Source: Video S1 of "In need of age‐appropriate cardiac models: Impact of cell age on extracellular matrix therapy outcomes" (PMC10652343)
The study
The authors keep human iPSC-derived cardiomyocytes (line DiPS 1016 SevA) in culture for about 3, 6 or 14 months. They treat them for 10 days with ECM prepared from decellularized left ventricles of young human donors (under 30 years), at a low (1x) or high (5x) dose, or leave them in plain medium, and compare the groups.

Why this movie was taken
It belongs to the calcium recordings of spontaneous activity in these cultures without infarction-like stress. Cells are loaded with the dye Fluo-4 AM (green, brighter when calcium rises) and filmed by fluorescence microscopy. Methods give 30 ms exposure for 30 s, and recordings before and after the drug isoproterenol (1 µM, 10 min). Single panel, no labels, clock or scale bar. The file gives no informative caption: the cell age, the ECM dose, whether the drug was present and the time between movie frames are not known.

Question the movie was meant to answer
How does the calcium signal in the culture change over time and space, and is there any movement with it?

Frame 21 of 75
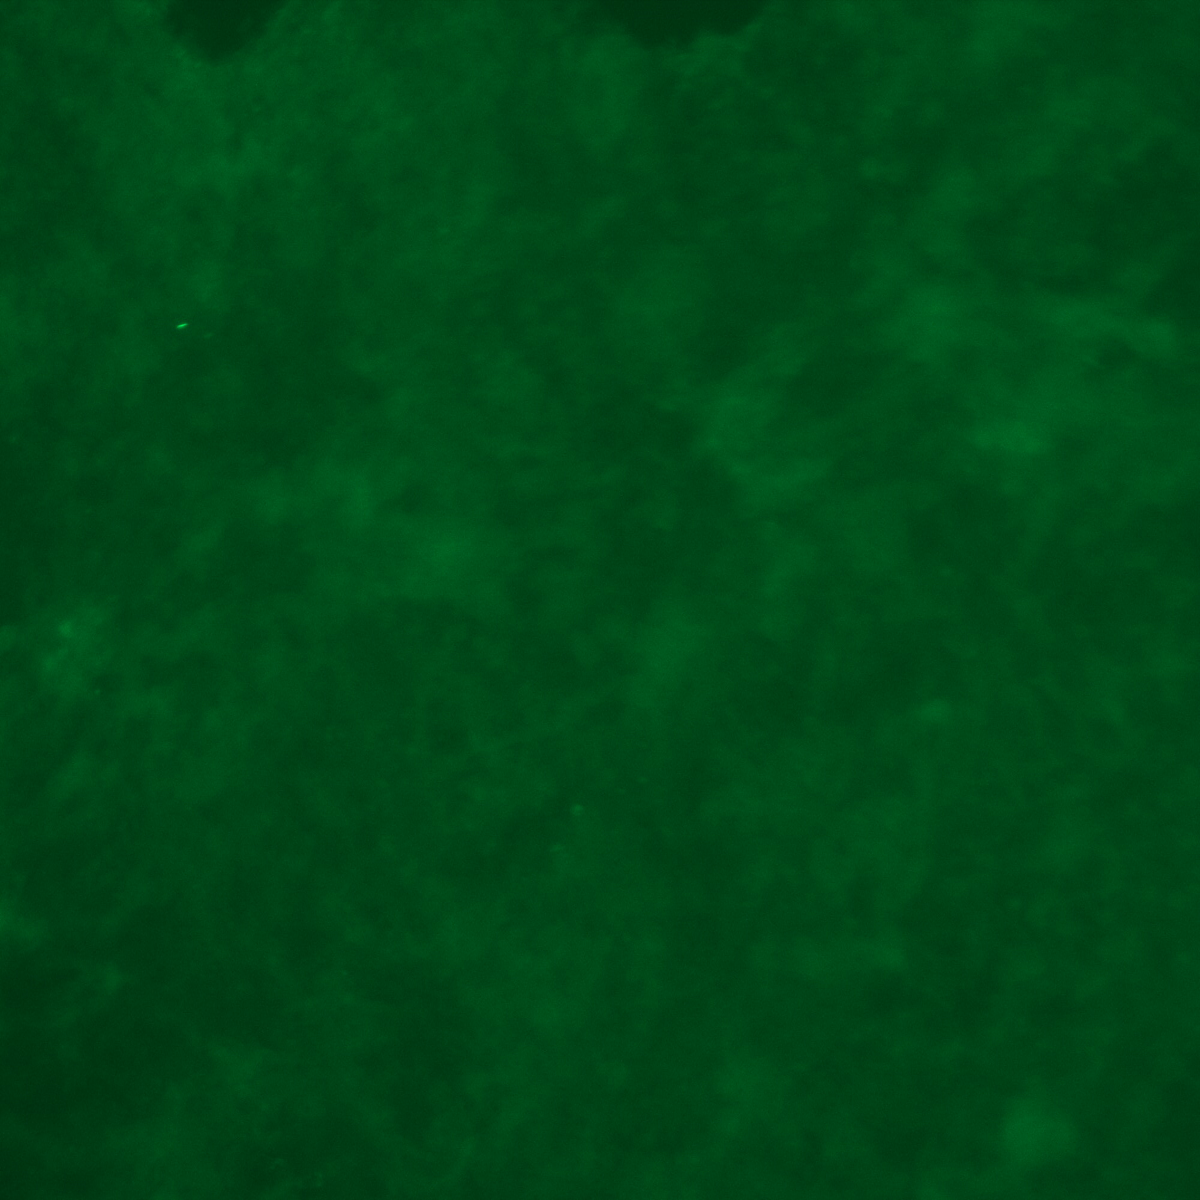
The culture is a nearly continuous layer of human iPSC-derived cardiomyocytes, broken only by two cell-free gaps at one margin. In such sheets, pacemaker-like cells depolarize spontaneously and gap junctions pass the action potential to their neighbours. L-type channels then admit calcium, which triggers ryanodine receptors to release more from the sarcoplasmic reticulum. Calcium binding to troponin C lets the myofilaments shorten; SERCA and the sodium-calcium exchanger then clear it, and the cells relax. Fluo-4 reports the calcium step, so the recording can test whether the cells fire together, how quickly they recover and whether the sheet moves with each transient. The wider study asks how culture age and young-heart ECM alter this cycle, but this culture's treatment is unknown.

At this moment the cells are in the calcium upstroke of a beat, not at rest. Fluo-4 has jumped by about a fifth across the whole field since the frame before, without a clear front. The sheet has begun to shorten: cells on the flank away from the sharp bright speck have moved by nearly 1% of the field width, those on the speck's flank by less than half of that, and the speck is drawn into a streak because it moves during the exposure. The same motion blurs the tissue texture. Brighter patches may hold more calcium, although uneven dye loading and overlapping cells would also contribute. Individual borders and sarcomeres are not resolved, and the few sharp specks are more likely debris or compartmentalized dye than calcium sparks.

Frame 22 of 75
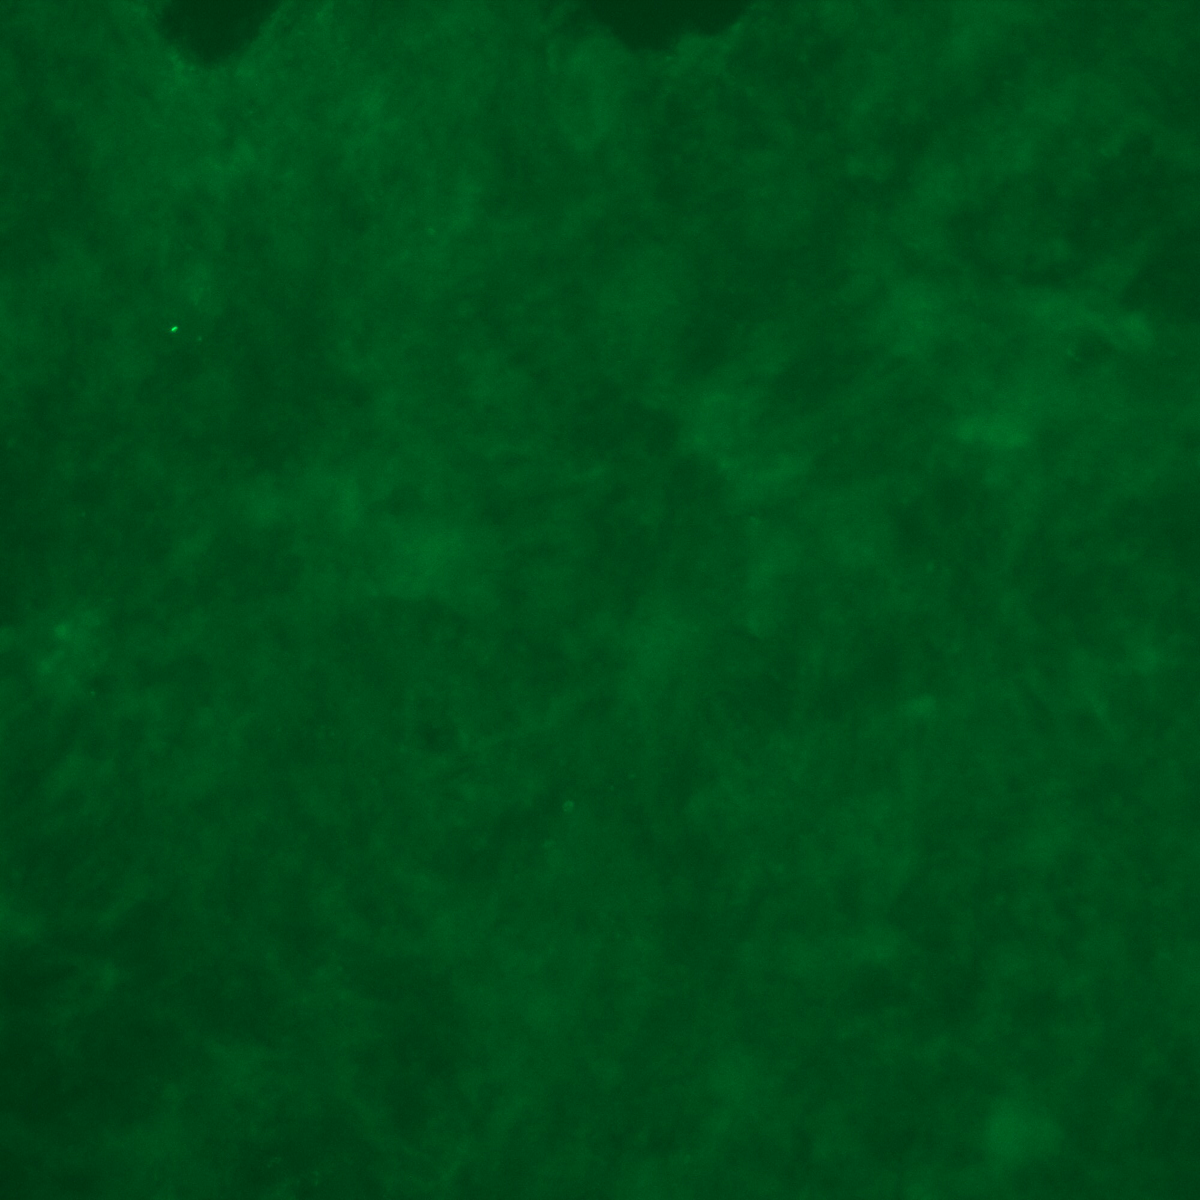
The sheet is now shortening strongly, the mechanical step of a beat. Features on the far flank travel about three to four times farther than those on the near flank, where the sharp speck lies, and the tissue beside the gaps shifts inward while cells deeper in the sheet move slightly the other way. This convergence is unlike uniform stage drift and fits cardiomyocytes pulling together through their junctions and shared matrix. Recoil after a neighbouring region's contraction could look similar, but it would not explain the calcium rise that accompanies it.

Fluo-4 gains the last quarter of its rise, broadly and with no travelling front, and reaches about 27% above its resting level. Most of the upstroke came one frame earlier, when the sheet had made less than a third of its movement, so calcium runs ahead of shortening, as excitation-contraction coupling predicts. The texture looks sharper mainly because less motion now falls within the exposure, so refocusing is not needed to explain it. Tissue drawn together may thicken and add a little brightness.

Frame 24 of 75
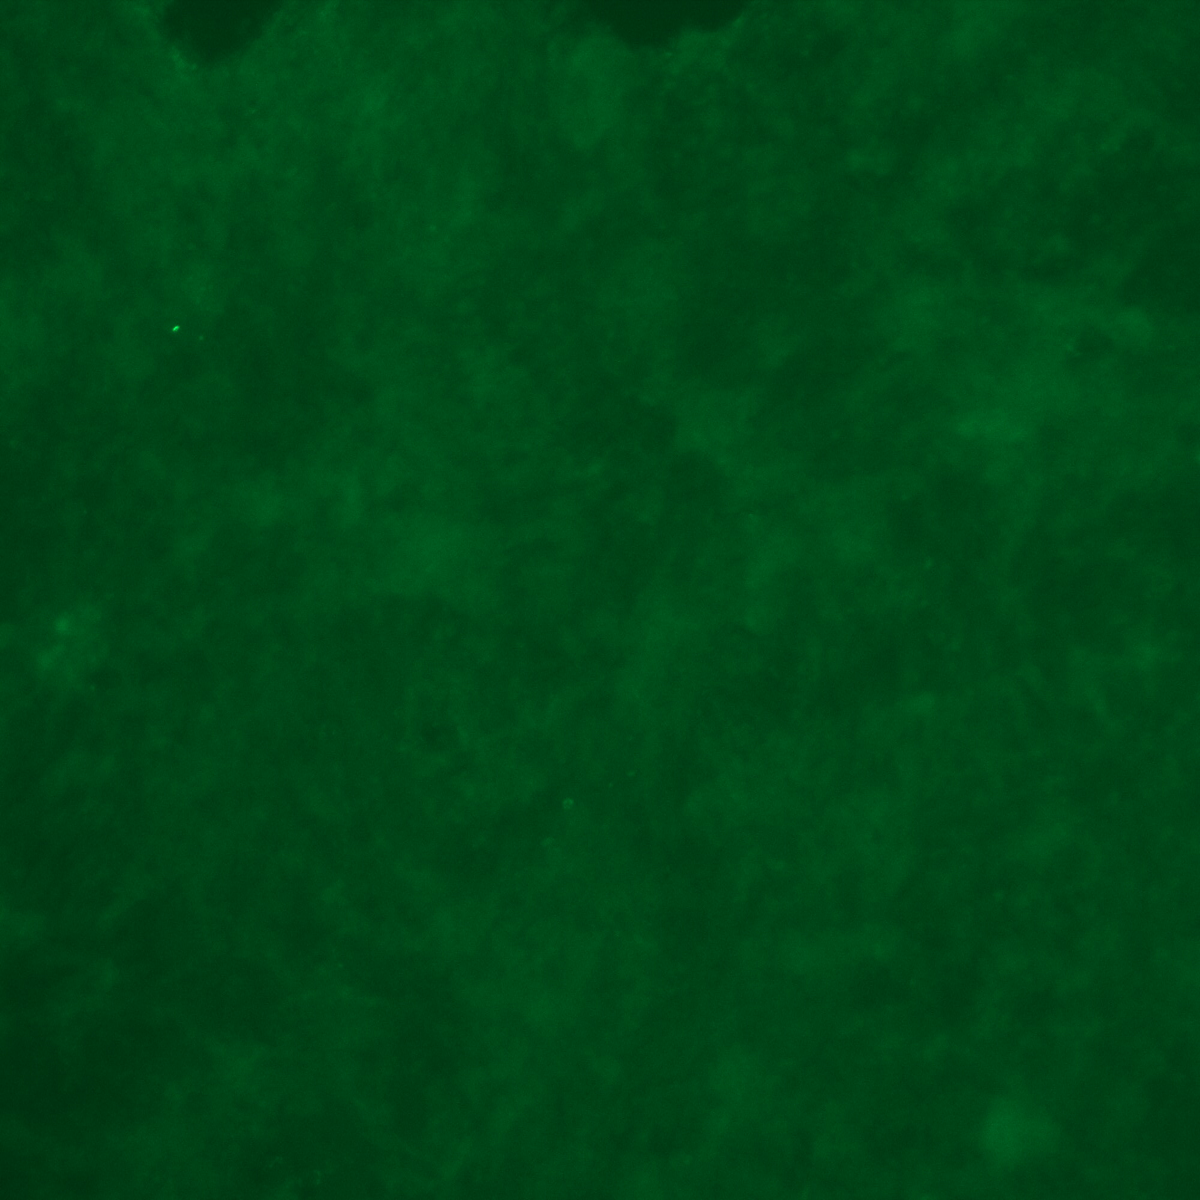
The cells are now clearing calcium from the cytosol while shortening peaks and begins to reverse. Fluo-4 loses about a third of its rise across nearly the whole sheet, including the cells on the flank that had been brightest, and no dark front sweeps through. Such a broad decline suggests that coupled cardiomyocytes recover nearly together, with SERCA refilling the sarcoplasmic reticulum and the sodium-calcium exchanger expelling the rest. Patches that were brighter stay relatively brighter, as uneven dye loading or tissue thickness would predict.

In the first step the far flank still draws toward a nearly still near flank although Fluo-4 has already started to fall. In the second step both flanks move outward, the far one more, so peak shortening lies between the two and relaxation has begun. Tissue beside the gaps and the cells below it edge back toward the margin. Net movement over both steps is very small while the signal falls clearly, so displacement is a poor explanation for the dimming. This strengthens the reading of the earlier rise as a real calcium transient.

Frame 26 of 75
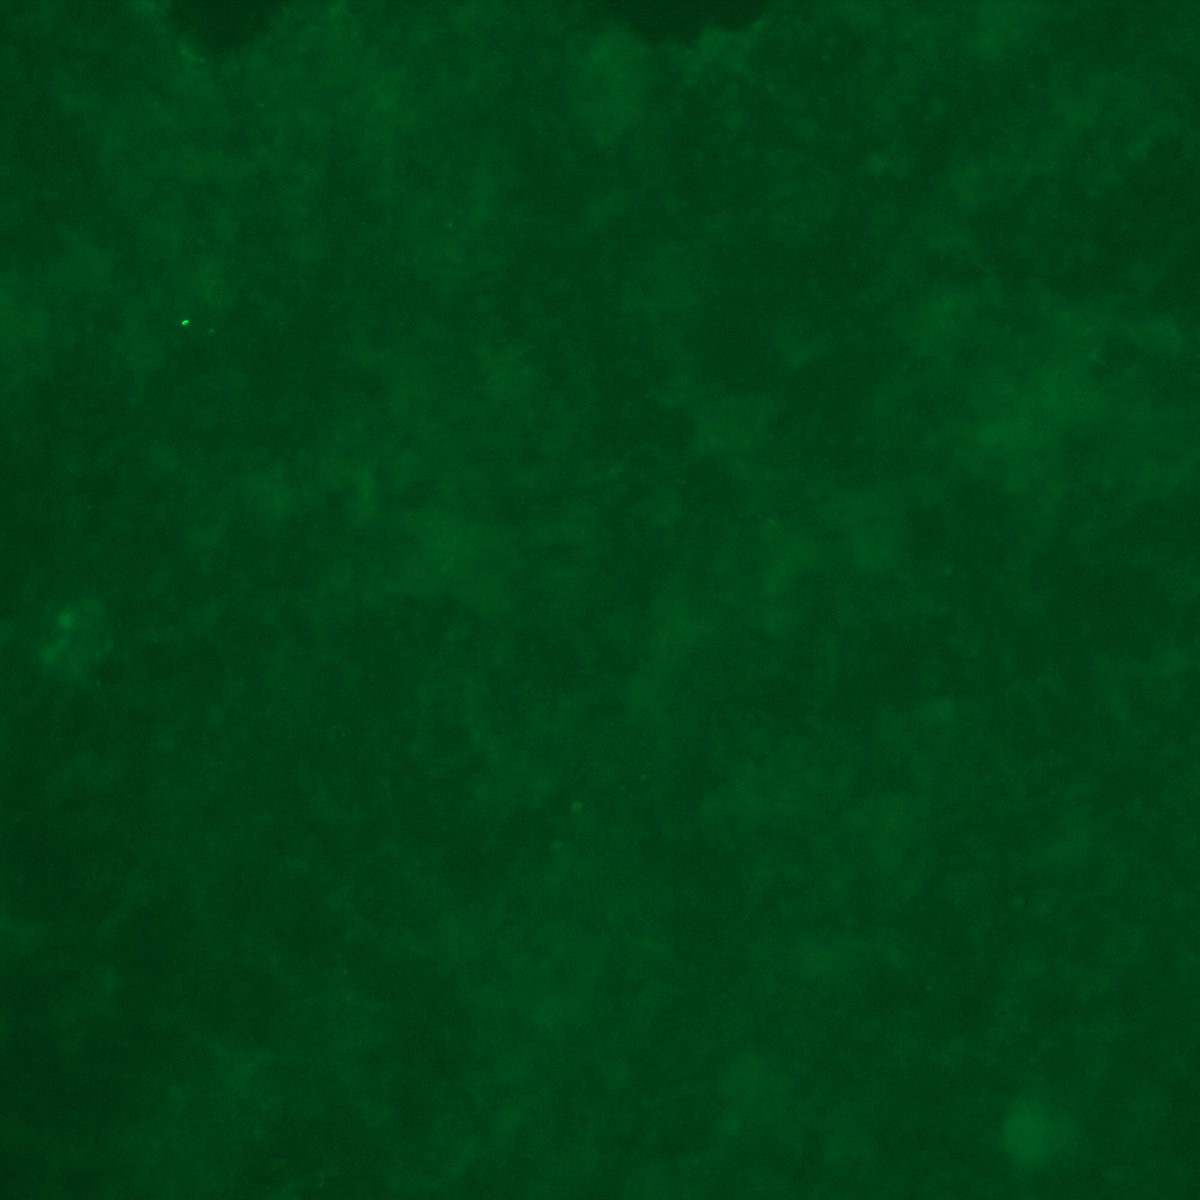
The cardiomyocytes are now relaxing and the sheet is lengthening again. Tissue on the two flanks shifts the same way, but the far flank travels up to roughly ten times as far, so the cells between are being stretched apart. The tissue beside the gaps also retreats toward the margin while cells deeper in the sheet edge the opposite way. This spreading along both axes reverses the earlier convergence and is hard to explain by stage drift, although pulling by contracting cells outside the field could contribute.

Fluo-4 keeps falling broadly, again without a visible front. It had already begun to fall while the flanks were still drawing together, so mechanical release lags calcium decline, as expected if calcium must leave troponin C and crossbridges detach before shortening ends. Stretched titin and matrix probably then supply the recoil. Lengthening proceeds steadily rather than as a snap, and neither calcium nor length has clearly reached a diastolic plateau. Thinning or defocus could add to the dimming.

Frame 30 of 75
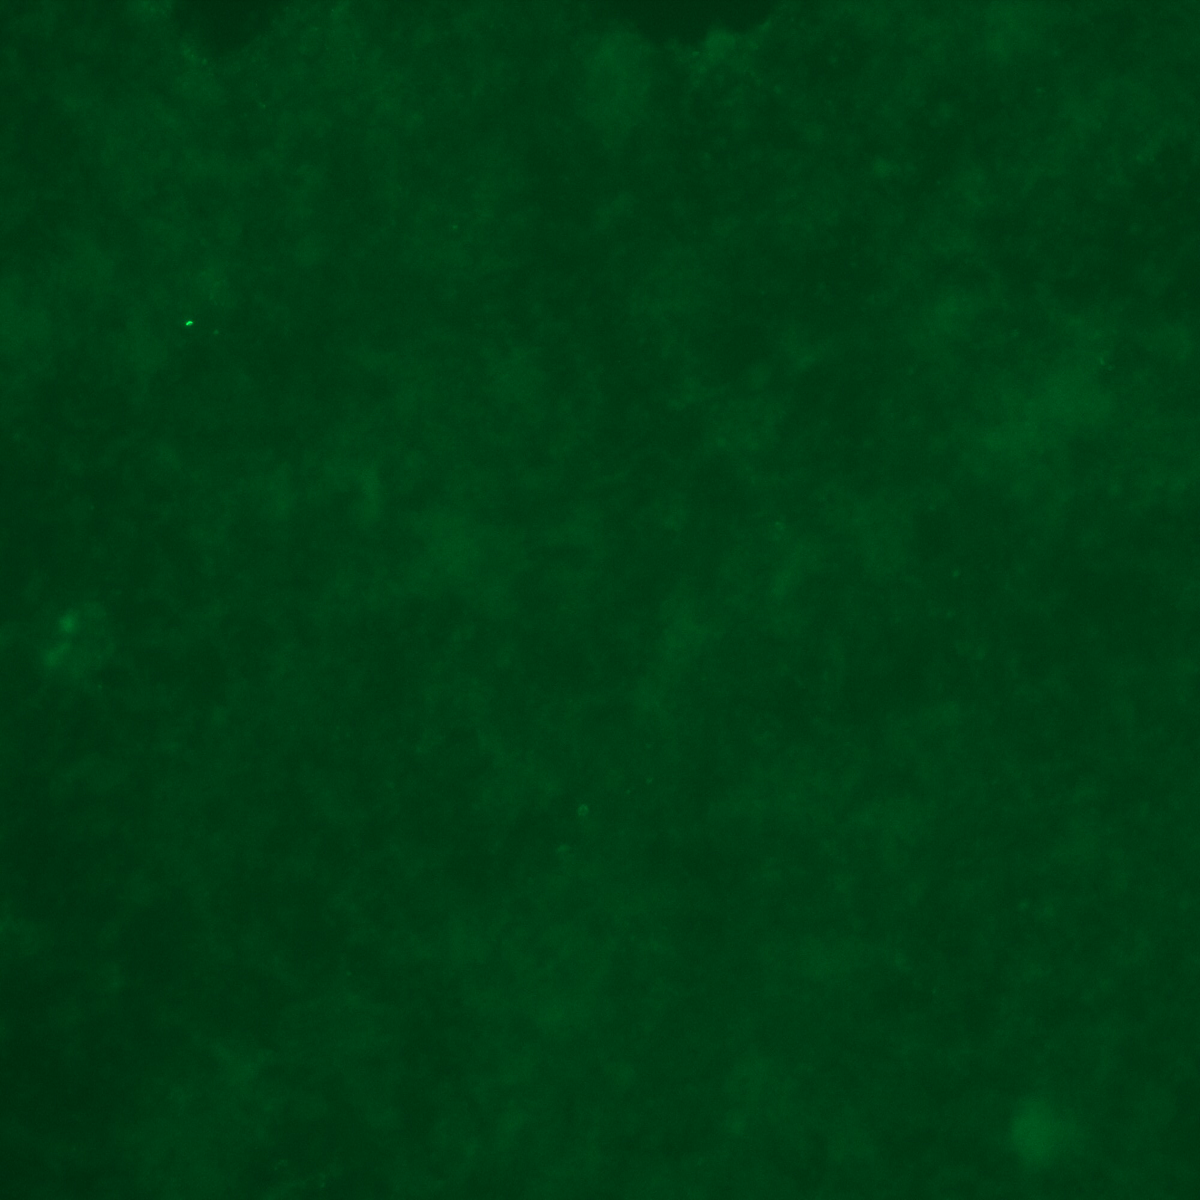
The cardiomyocytes are reaching the end of relaxation. The middle of the sheet and the far flank move outward by about half a percent of the field width, most of it in the first step and then in ever smaller ones; the near flank moves less than half as far. The sheet is therefore still lengthening, but mainly between the near flank and the middle. Such slowing is expected as the last crossbridges detach and elastic recoil comes into balance with viscous drag.

Fluo-4 still dims broadly after motion has nearly stopped, so SERCA and the sodium-calcium exchanger are probably clearing a slow calcium tail, although bleaching could contribute.

Against this decline, one small oval spot between mid-sheet and the far flank brightens in the last two steps, while its neighbours keep fading and hardly move. It is probably a single cell, or a small group, raising its calcium out of phase with the sheet. Spontaneous release from the sarcoplasmic reticulum is a likely source; in isolated cardiomyocytes diastolic calcium waves arise from leak through ryanodine receptors (PMC3911966). A non-muscle cell with its own calcium signal is also possible. The surrounding sheet shows no response.

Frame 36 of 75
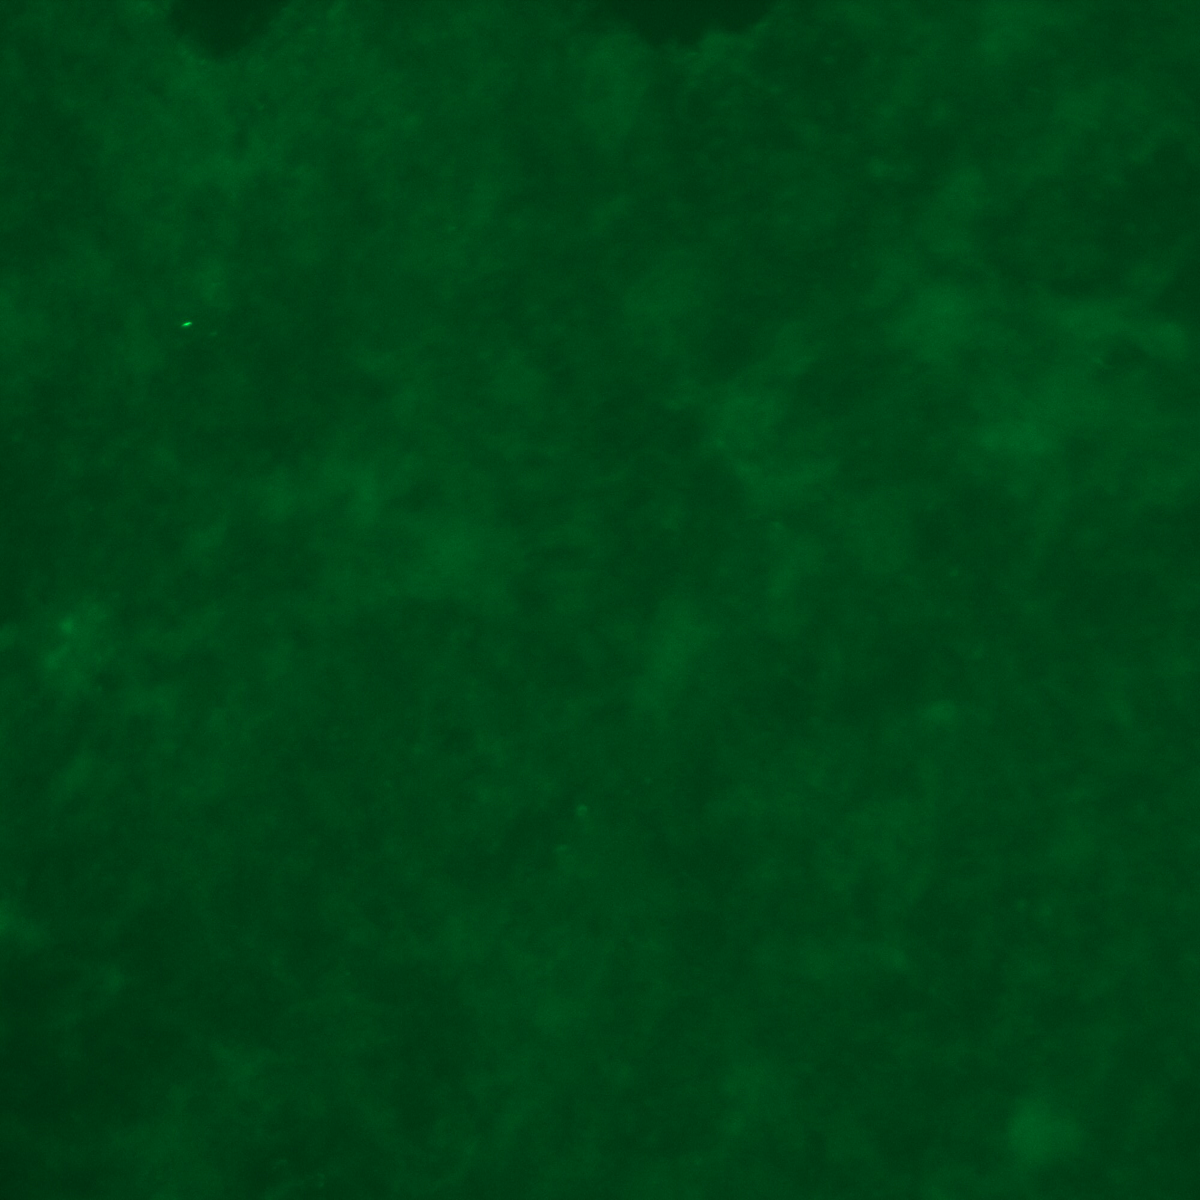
The cardiomyocytes first rest, then fire again. For five frames the sheet holds still and Fluo-4 creeps to its lowest level, so the cells have settled into diastole. One exception is the oval cell between mid-sheet and the far flank: its calcium peaks at the start of this rest, the bright zone slides along it over two frames, and it is dark again by the third. The sliding suggests a wave of calcium release inside one cell, and the quiet surroundings show that it did not recruit its neighbours.

In the last step Fluo-4 rises across the whole field with no sharp front. L-type entry and ryanodine-receptor release probably drive this upstroke. The gain is uneven: the near flank has gone somewhat further toward its peak than mid-sheet, so it may lead by a fraction of a frame, although a camera readout sweep or faster local kinetics could look alike.

The sheet has made only about a tenth of its movement, so displacement cannot explain the brightening. Shortening is nevertheless starting: a speck is streaked and one gap deepens. The upstroke comes 15 frames after the first one.

